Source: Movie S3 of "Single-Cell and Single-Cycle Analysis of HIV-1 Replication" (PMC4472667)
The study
The authors infect human cells with HIV-1 carrying fluorescent reporters and use live imaging, flow cytometry and western blots to time steps of a single replication cycle.

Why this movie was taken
It is example 1 of an individual MT4 cell (human T-cell line) infected with HIV-1(MA-GFP/Nef:cherry). The virus is VSV-G pseudotyped and limited to one cycle. GFP (green) is embedded in the matrix part of Gag and made from an unspliced, Rev-dependent transcript; mCherry (red) replaces Nef and is made from a fully spliced transcript. Cells were stuck to an adhesive-coated glass-bottom dish. Panels: GFP upper left, RFP (mCherry) upper right, DIC lower left (in the frames, fluorescence appears overlaid on it), fluorescence overlay lower right. The printed clock runs from 13:00 to 36:51, apparently hours:minutes after infection; 478 frames fit about 3 min per frame. No scale is given. Neighbouring cells are also in view; the caption does not say which cell is the example.

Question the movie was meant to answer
When does each reporter become detectable in an individual cell, and how does its intensity change over time?

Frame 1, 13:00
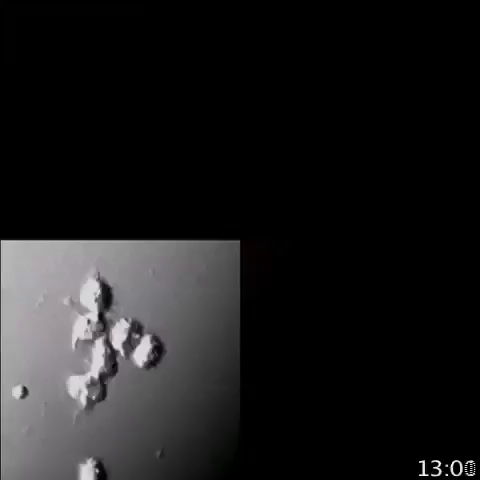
These MT4 T cells have been given a single-cycle HIV-1 that enters through VSV-G and then, as known from other work, must reverse transcribe its RNA, integrate the DNA and start transcription. Early viral transcripts are mostly fully spliced and leave the nucleus without viral help. They encode Tat, which boosts transcription, Rev, and here mCherry in place of Nef. Unspliced RNA, which encodes Gag, is held back until enough Rev accumulates to export it, so MA-GFP reports the late, Rev-dependent phase, after which Gag would normally assemble at the plasma membrane. The two reporters therefore let one cell time its own early-to-late switch, although fluorophore maturation and detection limits delay both readouts.

At 13:00 no cell has made detectable amounts of either reporter: both fluorescence channels are dark while DIC shows a loose cluster of rounded and irregular cells, several touching, with thin projections from some. Infected cells here could still be reverse transcribing or integrating, or could already be transcribing at levels too low to see; darkness cannot separate these, nor tell infected from uninfected cells. MT4 cells carry HTLV-1 and its Tax protein, which probably favours strong LTR activity once a provirus is in place.

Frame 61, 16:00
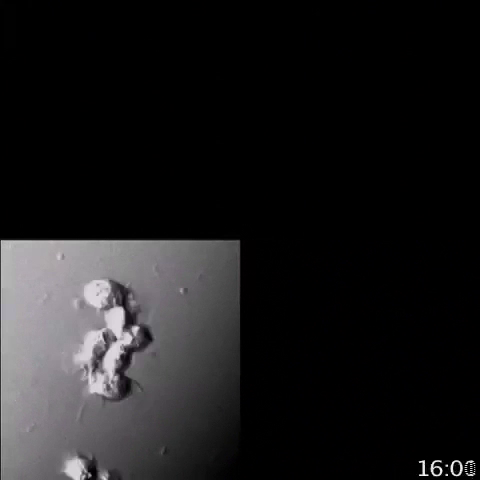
The MT4 cells are still in the reporter-silent part of the cycle: three more hours have passed and no cell shows detectable mCherry or MA-GFP. Any infected cell has therefore not yet accumulated enough mature mCherry to see, even though its fully spliced message does not need Rev. Reverse transcription or integration may be incomplete, or early transcription and Tat feedback may be under way below detection.

The cells themselves are active. They crawl over and around one another, extend and retract thin projections, and repeatedly rearrange the cluster. The uppermost cell detaches and rejoins several times: it stands apart at 14:06 and 15:30 and is back in contact at 16:00. From about 14:48 to 15:00 the whole cluster parts into an upper and a lower group, several cells stretching as the gap opens, and by 15:06 they bridge it again. Marks on the dish stay put throughout, so the cells themselves separated. Such actin-driven motility and reversible adhesion are normal for T cells, so nothing here points to a viral effect. Cells change places too much between views for me to follow every identity.

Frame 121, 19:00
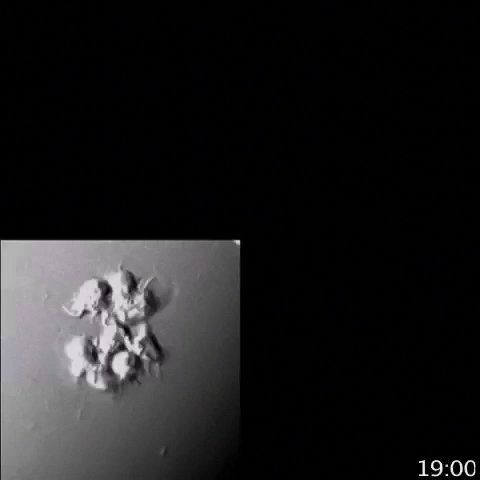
The MT4 cells remain reporter-silent at 19:00, with no cell showing detectable mCherry or MA-GFP. A faint mCherry-channel speck at 17:30 coincides with loose debris near the cluster, so it is not early viral expression. Any infected cell still lacks enough mature mCherry to register. Since that message is Rev-independent, the delay probably lies upstream of export, in reverse transcription, integration or the slow build-up of Tat-driven transcription, plus mCherry maturation.

The cells keep remodelling their contacts. One stands apart at 17:00, the group is compact at 17:30, and by 18:00 several cells have stretched out with long projections before gathering again by 19:00. Such quick reversals fit ordinary actin-driven crawling and adhesion. The group also seems to gain cells between 17:30 and 18:00. Neighbours, such as those at the edge of view at 17:00, may have crawled in, or cells may have divided, but no division is visible and overlap makes counting unreliable.

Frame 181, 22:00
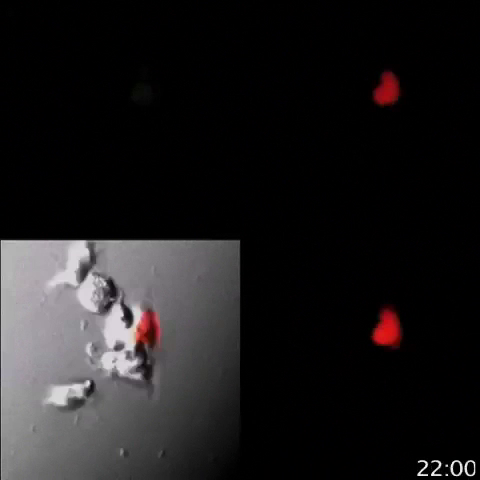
One MT4 cell has entered the early expression phase and now seems to be starting the late one. It shows the first trace of mCherry at 19:30, is clearly positive by 20:30, and brightens steeply until about 21:30. Such a rise after many dark hours fits Tat feedback, with Tat from the first transcripts boosting LTR transcription, though stable mCherry would accumulate even at a steady rate. The apparent levelling at 22:00 is uncertain because the cell looks less sharply focused.

MA-GFP is barely detectable in the same cell at 21:30 and faint but clearer at 22:00, about two hours after mCherry. That order is expected if unspliced Gag message must wait for Rev-mediated export, although different detection limits may contribute to the gap.

The infected cell still changes shape and stays among its neighbours, so early expression has not visibly stopped its motility. The neighbours remain dark: they may be uninfected, silent or slower.

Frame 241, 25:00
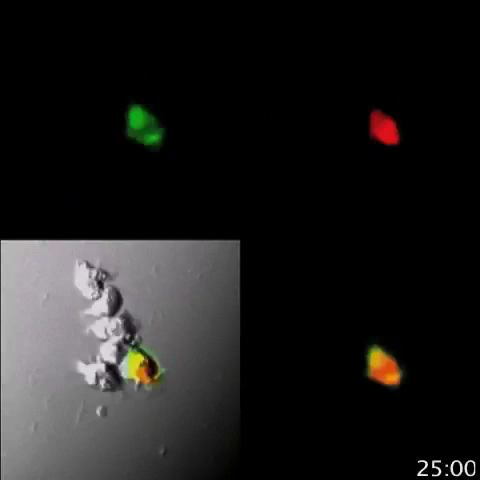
The infected MT4 cell is now firmly in the late phase. Its MA-GFP climbs from barely visible at 22:00 to strong by 25:00, so unspliced Gag message is reaching the cytoplasm and being translated, as expected once enough Rev has built up. mCherry recovers from its dip at 22:00 and keeps rising, but slowly: its whole-cell signal gains only about a fifth between the 22:00 and 24:00 hours while its brightest part reaches the display ceiling. Rev may be diverting transcripts from full splicing, but saturation would also flatten the rise.

The two proteins also distribute differently. mCherry fills the cell body, whereas from about 23:30 MA-GFP is patchy, with a dimmer interior, and by 25:00 it is concentrated at two opposite ends and reaches slightly beyond the mCherry outline. That suits Gag, which is largely kept out of the nucleus and binds the plasma membrane through matrix, although single assembly sites cannot be resolved and cell thickness contributes.

A dark upper neighbour very probably divides. It has been a smooth sphere since about 21:30, as cells become in mitosis; its surface turns knobbly at 23:12, and by 23:24 two smaller, smooth cells lie side by side there, though crowding at 23:18 hides the cleavage. The infected cell only changes shape and contacts, showing no obvious toxicity. No neighbour becomes clearly positive; a faint spot over a loose body among the upper cells at 22:54–23:18 soon vanishes.

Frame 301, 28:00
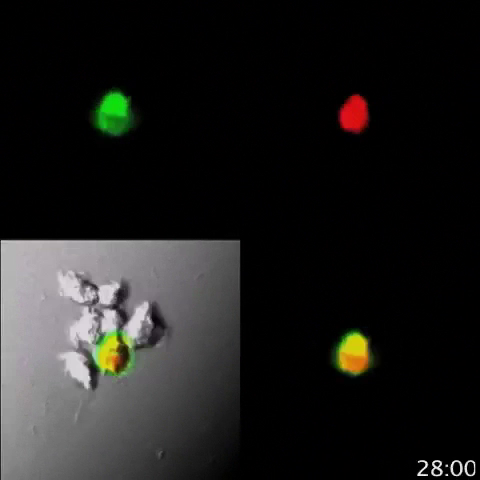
The infected MT4 cell is still accumulating Gag: MA-GFP brightens further between 25:00 and 28:00, so translation of Rev-exported unspliced message is outpacing Gag loss. Its brightest area now looks flat, probably display-limited, as does mCherry, so neither plateau would be readable.

The two-ended MA-GFP pattern at 25:00 was transient. From 25:30, one rounded bright region dominates, while mCherry also fills the dimmer remainder. The simplest reading is that Gag packs the thick cytoplasm beside a nucleus it largely does not enter, whereas mCherry spreads through both. Gag could also be polarising to a uropod or cell contact, as reported in other T cells; the bright side often faces the cluster, but no synapse is resolved. A faint MA-GFP fringe outside the mCherry outline fits membrane and thin projections, though blur contributes.

The cell has become more compact and rounded by 28:00, but its outline has fluctuated, so this is not yet evidence of toxicity. Neighbours keep moving and remain dark.

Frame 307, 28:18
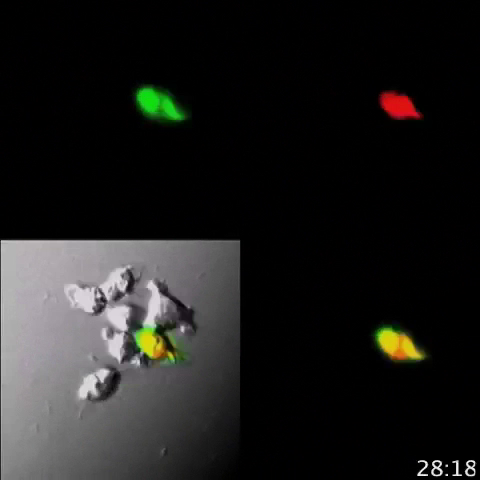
The infected MT4 cell is still motile and can remodel its shape within minutes, so its rounding at 28:00 was a passing posture and not a sign of toxicity. By 28:06 it pushes out a lobe on the side opposite its brightest MA-GFP region. The lobe is joined by a narrow neck at 28:12, when a fainter extension also appears on another side. By 28:18 the cell is one spindle, shifted about a cell width toward its tapered end, so this was not division. The taper is probably a leading protrusion driven by actin, with cortical contraction squeezing the cell body.

Both reporters enter the protrusions, initially dimly, probably because those parts are thin. At 28:18 two MA-GFP-rich regions flank a dimmer band where mCherry persists. This strengthens the idea of a Gag-poor nucleus between cytoplasmic pools, although polarised Gag at the rear remains possible.

Neighbours also change shape and remain dark. Reporter levels show no readable trend over 18 minutes.

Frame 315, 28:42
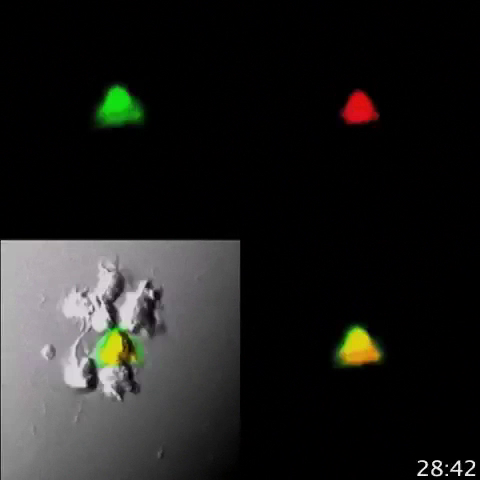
The infected MT4 cell keeps reversing and re-spreading, so the taper at 28:18 was a brief probe and not the start of sustained migration. It is withdrawn by 28:27. By 28:30 the cell instead spreads a faint sheet away from most neighbours, then elongates by 28:39 and ends broad-based, wedged between dark neighbours about a cell width from where it began. Actin-driven spreading with cortical contraction probably drives these changes within minutes.

The sheet shows MA-GFP well beyond the mCherry outline. A thin, membrane-rich lamella would do this if Gag is bound to its membrane while soluble mCherry has little volume to fill, although different display thresholds could contribute.

The brightest MA-GFP lobe stays toward the upper neighbours, beside a Gag-poorer, mCherry-rich region, probably the nucleus. Its position opposite the spreading side makes a Gag-rich uropod more plausible, but thick cytoplasm would look similar. Expression shows no readable trend.

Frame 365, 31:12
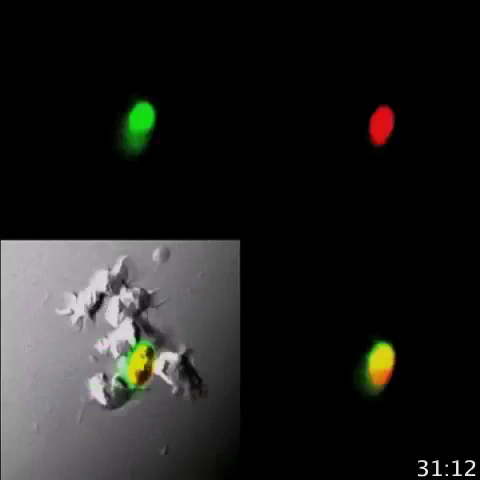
The infected MT4 cell keeps rebuilding one polarised layout while it crawls among its neighbours. At 29:06 a Gag-rich pole faces most of the cluster, then comes an mCherry-rich, Gag-poor region, probably the nucleus, and a thin MA-GFP-bearing sheet spreads on the far side. By 29:54 the cell is branched and the single bright pole is lost. The layout is back by 30:18, and after a compact phase at 30:48 it is clear again at 31:06 and 31:12. Blending of successive images in alternate views makes the striped outlines unreliable.

Sheet, nucleus, Gag-rich pole is the order expected of a T cell with a lamella in front and a uropod behind. Direction argues against a fixed version of this. Up to 31:06 the body hardly drifts while its branched sheet faces open dish; then by 31:12 it jumps more than a cell width the opposite way, toward neighbours, and the faint sheet left beside it may be trailing membrane. Thick cytoplasm beside the nucleus therefore remains a good explanation for the bright pole.

Such active remodelling about ten hours after MA-GFP appeared shows no obvious toxicity. Neighbours remain dark, and expression shows no readable trend.

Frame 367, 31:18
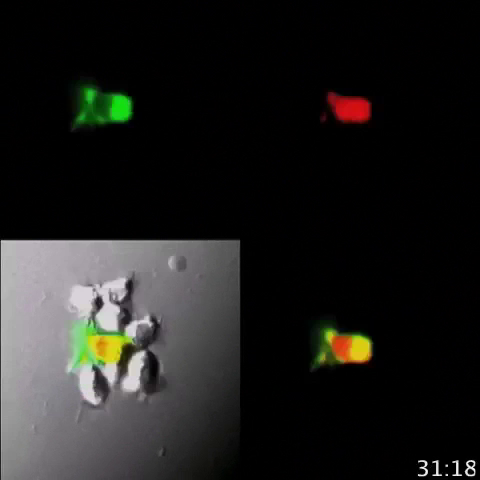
The infected MT4 cell has reoriented and crawled, this time with its thin sheet leading. Between 31:12 and 31:18 it turns about a quarter turn and shifts roughly a cell width away from the right-hand neighbours, while fixed marks on the dish stay put. The Gag-rich pole now trails, touching or nearly touching those neighbours. The probable nucleus, Gag-poor but mCherry-filled, lies in the middle, and a broad sheet spreads ahead. This matches a T cell with a lamella in front and a uropod behind, so it strengthens the uropod reading that the previous shift weakened. Thick rear cytoplasm could still explain the brightness, and the intermediate steps are not resolved.

MA-GFP outlines ribs and a pointed tip in the sheet, and mCherry enters some of them. They are therefore probably ruffles or thicker folds holding both membrane and cytoplasm, not necessarily Gag assembly sites.

Several neighbours also round up and regroup but stay dark. Reporter levels show no readable trend.

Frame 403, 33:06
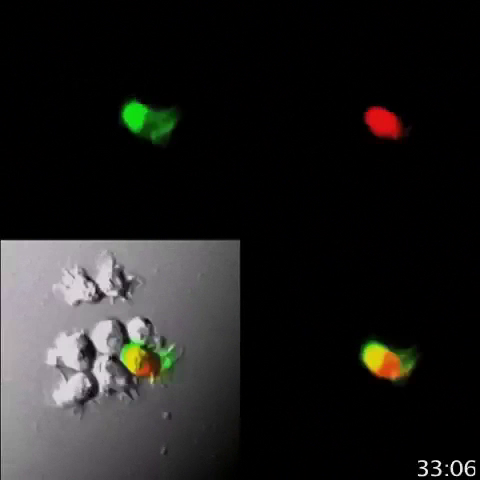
The infected MT4 cell collapses and rebuilds its polarised layout twice, and the second time it comes back reversed, so its front and rear are not fixed. From 31:36 to 31:54 it is compact, and the two reporters nearly coincide apart from a faint MA-GFP fringe. The Gag-poor band is hidden, probably because Gag-rich cytoplasm lies above or below the nucleus in a rounded cell, although display saturation could also hide it. At 32:00 the cell stretches and the band reappears, sharp, with Gag on both sides and mCherry running through it, which shows that the nucleus had only been covered. It is compact once more by 32:12.

By 32:30 the cell has re-spread its sheet, with the probable nucleus in the middle and the Gag-rich pole opposite, and it has that order at 32:48. It folds up again at 32:54, and by 33:06 the sheet faces open dish on the other side, the pole lies against neighbours, and the body has shifted more than a cell width toward the new sheet. This fits a lamella leading and a uropod trailing, while thick rear cytoplasm remains possible.

Such quick repolarisation, over 11 hours after MA-GFP appeared, argues against serious loss of cytoskeletal function. Neighbours regroup but stay dark, and neither reporter shows a readable trend.

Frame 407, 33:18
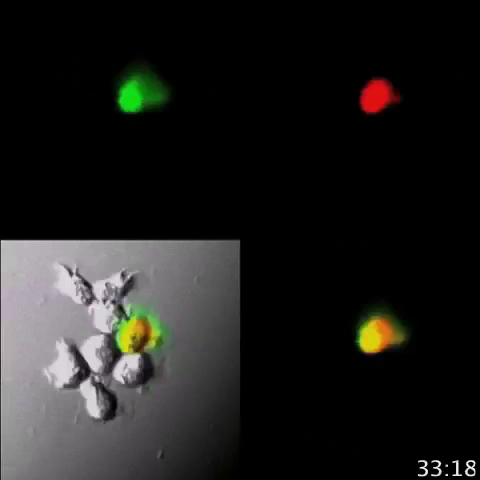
The infected MT4 cell swings its whole polarised axis again, keeping the order Gag-rich pole, probable nucleus, thin sheet. Until 33:12 it slims and extends the MA-GFP-bearing sheet down its open side, but its body does not follow. By 33:18 that extension is gone. The axis has turned about a quarter turn, and the body has moved most of a cell width the other way, while the Gag-rich pole touches a dark neighbour. The first extension was thus a failed probe, probably withdrawn by cortical contraction as actin assembly shifted elsewhere.

The new sheet does not point straight along the path; it faces open dish obliquely, more than half a right angle off the direction the body took. The layout therefore fits a uropod trailing a lamella only loosely. Dark cells also rearrange, joining the upper pair to the cluster, and one now lies about where the infected cell was, so pushing or pulling by neighbours could explain the move as well. The new sheet is hazy, perhaps lifted off the dish or out of focus. A small mCherry-containing protrusion shows that cytoplasm enters part of it. Neighbours stay dark and reporter levels show no readable trend.

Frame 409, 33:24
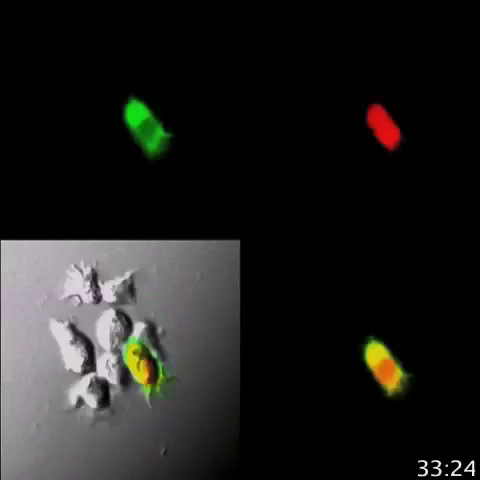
The infected MT4 cell abandons the sheet it had at 33:18 and repolarises again, now as a slim, elongated cell pointing away from the cluster. Within six minutes its body has moved about a cell width back toward open dish, much farther than the slight drift of the dish marks, and the intermediate steps are not resolved. The Gag-rich pole trails beside dark neighbours while MA-GFP-bearing spikes extend from the front. These are probably actin-driven protrusions, given the direction of travel, and the layout again fits a uropod behind a leading edge.

The MA-GFP-poor band now has sharp borders, with Gag on both sides and mCherry continuous through it. This strengthens its reading as the nucleus between cytoplasmic pools.

A dark cell now lies about where the infected cell was, and the upper pair has separated from the cluster, so crowding may have helped displace it. Neighbours stay dark and reporter levels show no readable trend.

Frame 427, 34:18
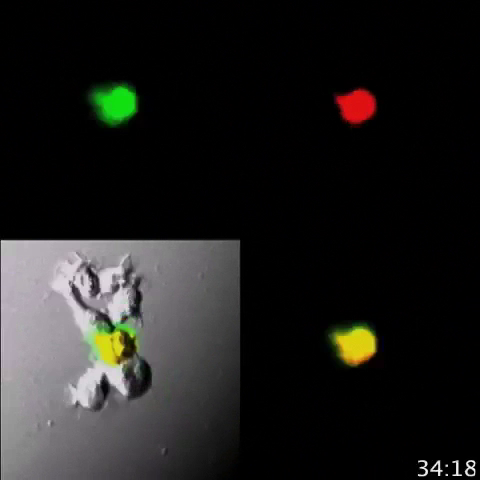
The infected MT4 cell first stays tethered while it probes, then folds up and moves back into the cluster. From 33:24 to 34:00 the Gag-rich pole hardly shifts against dark neighbours, while the far end fans out a thin MA-GFP-bearing sheet and swings it across open dish. The front seen at 33:24 therefore did not drive further advance, probably because adhesion at the pole held the body. A pole that stays at the contact while the rest pivots favours polarised Gag at a uropod or cell contact, but thick cytoplasm anchored there would look the same.

By 34:09 the sheet has mostly withdrawn. By 34:18 the rounded cell lies about a cell width from its 34:00 position, bridging upper and lower dark cells, with a small mCherry-containing protrusion and MA-GFP haze on the opposite side. Its polarity may have reversed, or the regrouping neighbours may have pulled it. The Gag-poor band is again hidden, as in the earlier compact phase, so the wider bright area does not show new Gag synthesis. Neighbours stay dark.

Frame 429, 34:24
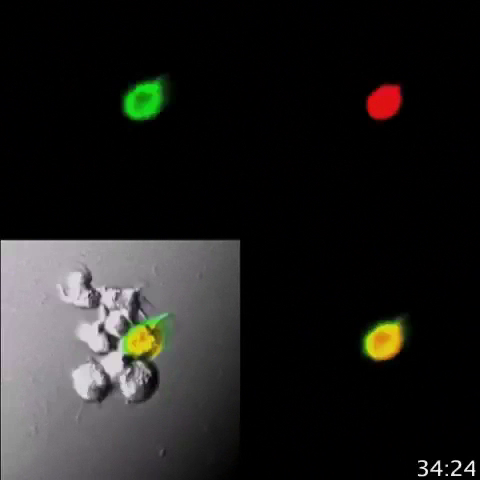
The infected MT4 cell opens its folded layout and slips to the open edge of the cluster, showing Gag as a ring for once and not as a single pole. By 34:24 MA-GFP surrounds a dimmer centre that mCherry still fills. This is probably the nucleus seen face-on within a shell of Gag-rich cytoplasm and membrane, and it supports the view that the nucleus was merely hidden at 34:18. Gag encircling the nucleus also weakens the idea of a lasting uropod pool; part of the bright pole was probably thick cytoplasm seen from the side. The dimmer centre need not mean Gag loss.

The body moves most of a cell width away from the small protrusion of 34:18, while the dish marks stay put, so that protrusion was not leading. A new MA-GFP-bearing point and faint sheet now face open dish. The cell may have crawled that way, but dark cells fill its former place and could have pushed it. Several neighbours have rounded up; all remain dark.

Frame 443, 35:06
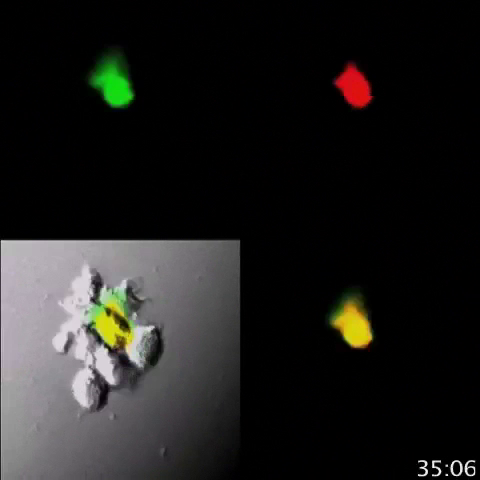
The infected MT4 cell leaves the open edge, re-enters the cluster and reverses its front and rear twice while rebuilding the same polarised layout. Its Gag ring is lost by 34:30. By 34:36 a rounded Gag-rich pole lies below, a Gag-poorer, mCherry-filled region, probably the nucleus, lies beside and above it, and a thin MA-GFP-bearing sheet extends upward. This order still holds at 34:48. By 34:54 the cell has folded up into a compact body and shifted nearly a cell width away from its old sheet; only at 35:00 is the inverted order visible, with little sheet. By 35:06 the sheet again faces the upper neighbours and the body has moved that way.

The second reversal, with the body following its new sheet and the Gag-rich pole behind, fits actin-driven protrusion in front and a contractile uropod at the rear. The first does not need a leading sheet, since the body moved while compact; contraction, or pushing and pulling by neighbours, could have done it. The pole's quick return tempers my 34:24 doubt: ring and pole are probably alternate arrangements, or views, of one Gag-rich cytoplasm.

Two large neighbours, one now in the infected cell's former place, stay rounded as spheres, as T cells do in mitosis, but neither has yet cleaved. All neighbours stay dark, and reporter levels show no readable trend.

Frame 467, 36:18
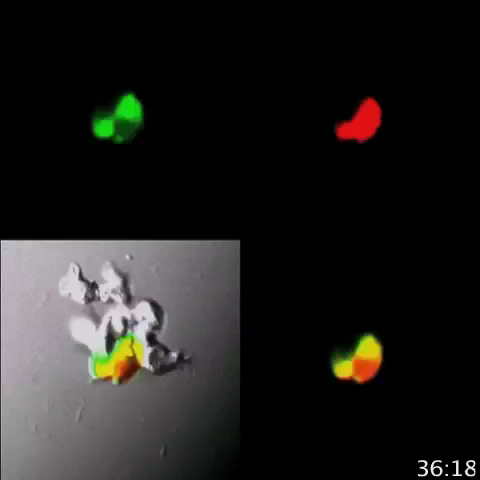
The infected MT4 cell holds its polarised layout for about half an hour, loses it, then re-forms with its Gag split around the nucleus. From 35:18 to 35:42 a Gag-rich pole, the probable nucleus and a thin MA-GFP-bearing sheet keep their order while the sheet swings round. The body stays near its place and then slips most of a cell width away from where the sheet pointed, so protrusion alone does not ensure migration. From 35:48 the cell is mostly compact with the Gag-poor band hidden, apart from a brief upward stretch at 36:00.

By 36:18 it has moved about a cell width to the open lower edge of the cluster and bent. Two Gag-rich lobes now flank one sharply bordered, mCherry-filled region, without two separate nuclei, so this is not evidence of division. The split favours displaced cytoplasm over a permanent uropod store, although uropods may form transiently.

The two spherical neighbours lose their round form. The right-hand one gives way by 35:18 to two smaller bodies, probably daughters, as after the rounding and splitting seen at 23:24. The lower one is covered in round blebs from 35:12 to 35:36. Blebbing accompanies cytokinesis in many cells, but this long, mulberry-like phase could also be early apoptosis, and neither cleavage nor death is resolved. A long, knobbed process projects from the same region at 35:42, and a similar one points elsewhere at 36:00–36:06. Neighbours stay dark; reporter levels show no readable trend.

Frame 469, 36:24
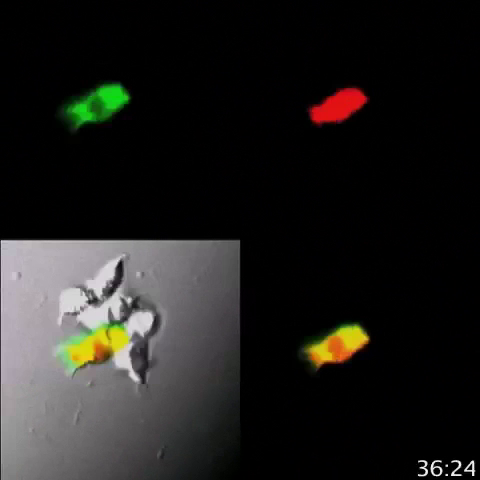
The infected MT4 cell straightens from its bent form into a bar and repolarises toward open dish. By 36:24 its larger Gag-rich end abuts dark neighbours, followed by a Gag-poor patch that mCherry fills, a smaller Gag-rich zone, and a faint MA-GFP-bearing sheet with little mCherry. Gag on both sides of that patch again fits a nucleus between cytoplasmic pools. The patch is smaller and rounder than at 36:18, probably because the nucleus turned or cytoplasm now overlies part of it, so this need not mean Gag entered it.

The body moves about a cell width, roughly toward the new sheet and far more than the dish marks drift, but image blending at 36:21 hides the steps. Actin-driven protrusion with rear contraction could do this. However, a tapered dark cell now occupies part of its former place, so pushing is also possible.

An upper neighbour also stretches into a spindle, so this quick remodelling is not peculiar to the infected cell. Neighbours stay dark; reporter levels show no readable trend.

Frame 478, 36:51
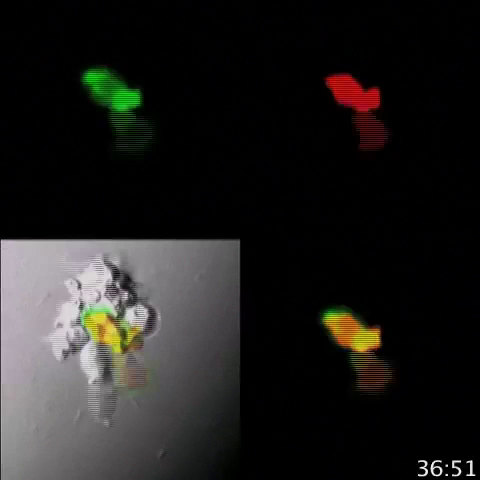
The infected MT4 cell ends the movie still polarised and remodelling, about 17 hours after mCherry and 15 hours after MA-GFP appeared, with no visible collapse. By 36:30 it has turned and moved back among dark neighbours, keeping its Gag-rich pole, mCherry-filled probable nucleus and thin sheet in order. The body then stays nearly put while the sheet breaks into short projections and, by 36:42, becomes a small lobe joined by a narrow neck. The lobe carries both reporters, so cytoplasm had flowed into it, probably pushed by cortical contraction. It is drawn back by 36:48, so this was not division, and the opposite, Gag-rich end now bulges instead. The Gag-poor zone then loses contrast, probably because cytoplasm overlies the nucleus.

The cell is also spread wide: its mCherry-bearing area is about a quarter larger than in the hour before. It may simply be flatter, or hold more protein, which the saturated display cannot separate. The faint second body at 36:51, and the dimmer reporters there, are blending of successive images, not released material or lost expression; a dark neighbour is doubled too. The second body probably marks where the cell moves next, on the side of the bulge.

Neighbours never become clearly positive, as expected without viral spread in a single-cycle infection, although silent infection cannot be excluded.

